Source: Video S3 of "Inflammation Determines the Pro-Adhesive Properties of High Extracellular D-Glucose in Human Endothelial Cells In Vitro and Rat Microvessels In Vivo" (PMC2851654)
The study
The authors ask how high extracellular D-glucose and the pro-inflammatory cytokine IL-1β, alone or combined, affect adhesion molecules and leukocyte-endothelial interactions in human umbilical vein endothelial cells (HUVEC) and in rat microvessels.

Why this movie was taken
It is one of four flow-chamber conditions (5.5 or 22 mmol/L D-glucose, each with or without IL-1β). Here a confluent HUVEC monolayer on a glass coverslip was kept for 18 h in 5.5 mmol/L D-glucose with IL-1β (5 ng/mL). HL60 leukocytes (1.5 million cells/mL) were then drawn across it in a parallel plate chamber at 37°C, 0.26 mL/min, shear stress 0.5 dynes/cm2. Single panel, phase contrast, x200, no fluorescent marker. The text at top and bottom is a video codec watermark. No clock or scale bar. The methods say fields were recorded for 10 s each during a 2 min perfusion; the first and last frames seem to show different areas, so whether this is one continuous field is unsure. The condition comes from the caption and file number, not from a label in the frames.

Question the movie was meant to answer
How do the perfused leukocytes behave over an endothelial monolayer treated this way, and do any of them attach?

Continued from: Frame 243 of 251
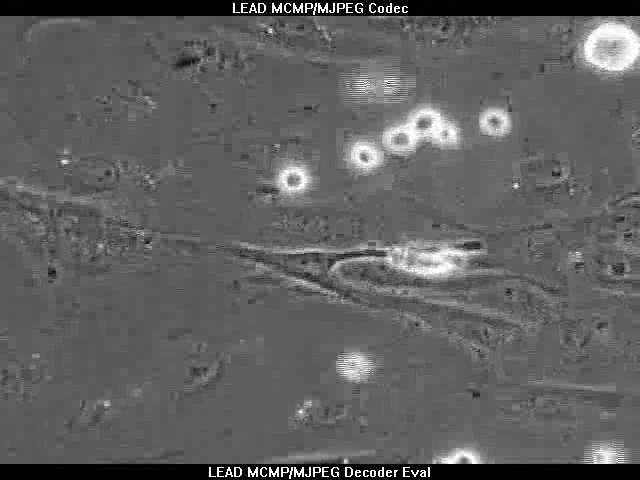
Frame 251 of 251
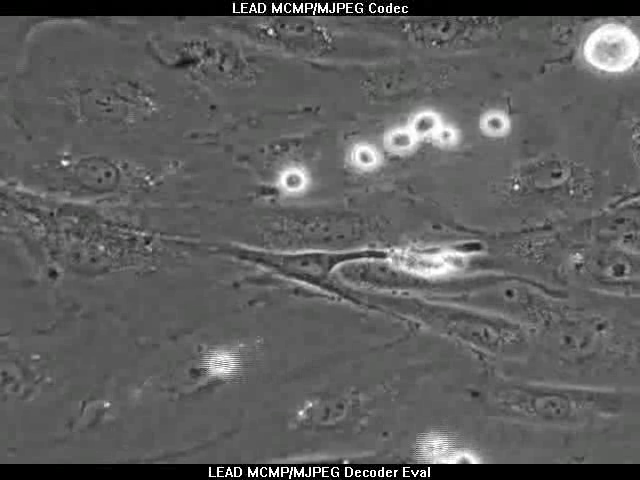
The endothelium now appears to hold all six clustered HL60 cells close to full arrest. With the field almost still for about eight frames, none slips by more than about a fiftieth of a diameter relative to the layer, whereas the earlier average rolling pace would have carried each about a quarter of a diameter. A single roller can stall this long, but six stalling together is less likely, so firm integrin bonds such as VLA-4 with VCAM-1 are plausible. Clumping may also shelter or hold some cells.

Flow continues past them. The defocused cell is swept out of view, and the skimming newcomer covers nearly four diameters at an almost constant pace, confirming near-surface transport. The lower unbound cell sweeps past the held cell there, perhaps slowing slightly, but neither captures nor dislodges the other.

IL-1β-treated endothelium in normal glucose thus shows capture, rolling and sustained holding in this movie, but selectively and patchily. Attributing this to IL-1β or particular molecules requires the untreated condition and molecular tests.

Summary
HUVEC form the vessel floor. In other work, IL-1β induces E-selectin, VCAM-1 and ICAM-1, allowing short-lived bonds to brake leukocytes and integrins to arrest them. E-selectin after static IL-1β is near baseline by 16 h (PMC3286450) and VLA-4 can also support rolling on VCAM-1 (PMC3410440), so at 18 h either could be braking cells. None is labelled here. There is no clock, so times are frame numbers; 251 frames would be about 10 s at 25 frames per second. Free cells jump about twice as far at regular intervals, about every fifth step where checked, so some frames were probably dropped.

From frame 1, two HL60 cells rolled in uneven steps, and an oval cell stayed fixed until the field moved. By frame 33 the endothelium had caught another cell, which broke free by frame 65. A third lasting roller entered by frame 159, and a fourth was braked by frame 208, then crept by frame 228. Many cells passed uncaught throughout, some close to the surface.

From frame 229 the field shifted. The next area held six grouped cells, in register with the endothelium (frames 238–243) and without measurable slip while the field was nearly still (to frame 251). A single cell beside a granular patch slipped slowly downstream (frames 236–242), and other cells kept streaming past.

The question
Leukocytes do attach: over this monolayer some roll, some stay fixed, and many pass by. The movie answers this clearly as a description. Rolling shows in frames 1–228, capture in frames 33 and 208, and release in frame 65. The oval cell, fixed from frame 1 to 228, is the best evidence for firm adhesion. The six grouped cells support sustained holding (frame 251), but over too few frames to exclude very slow rolling.

The companion movies help with what the treatment does. Without IL-1β, at 5.5 or 22 mmol/L glucose (Videos S1 and S2), many cells stream past and almost none slows or stays, whereas here about three to five are slow or fixed at any time in the first field. This fits an IL-1β effect. With IL-1β and 22 mmol/L glucose (Video S4) about a dozen bright bodies are slow or fixed, which hints that high glucose adds to it. Each condition is one short recording of one or two areas, so these are not adhesion rates, and the molecules remain unidentified.

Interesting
First, the six held cells form a loose string roughly along the flow (frame 251), while the first field's cells are scattered. Attached cells may help catch others downstream, or a ligand-rich patch or an arriving clump may explain it. Confidence is low, because their arrival was not seen. Recording from the start of perfusion, blocking L-selectin or PSGL-1, and staining E-selectin and VCAM-1 afterwards would separate these.

Second, rollers step mostly out of phase under the same flow (frames 159–228), which suggests separate bond turnover under each cell. Confidence is moderate, since steps partly coincided around frame 208. High-speed tracking with flow-marker beads, with E-selectin and VLA-4 blocked separately, would test it and show which bond carries the rolling at 18 h.

Third, the oval cell is both non-round and fixed, while the rollers look round. It may have begun to spread after integrin activation, or simply be misshapen or damaged. Confidence is low. Longer recording, VLA-4 blockade, a viability dye and contact-area imaging would help.

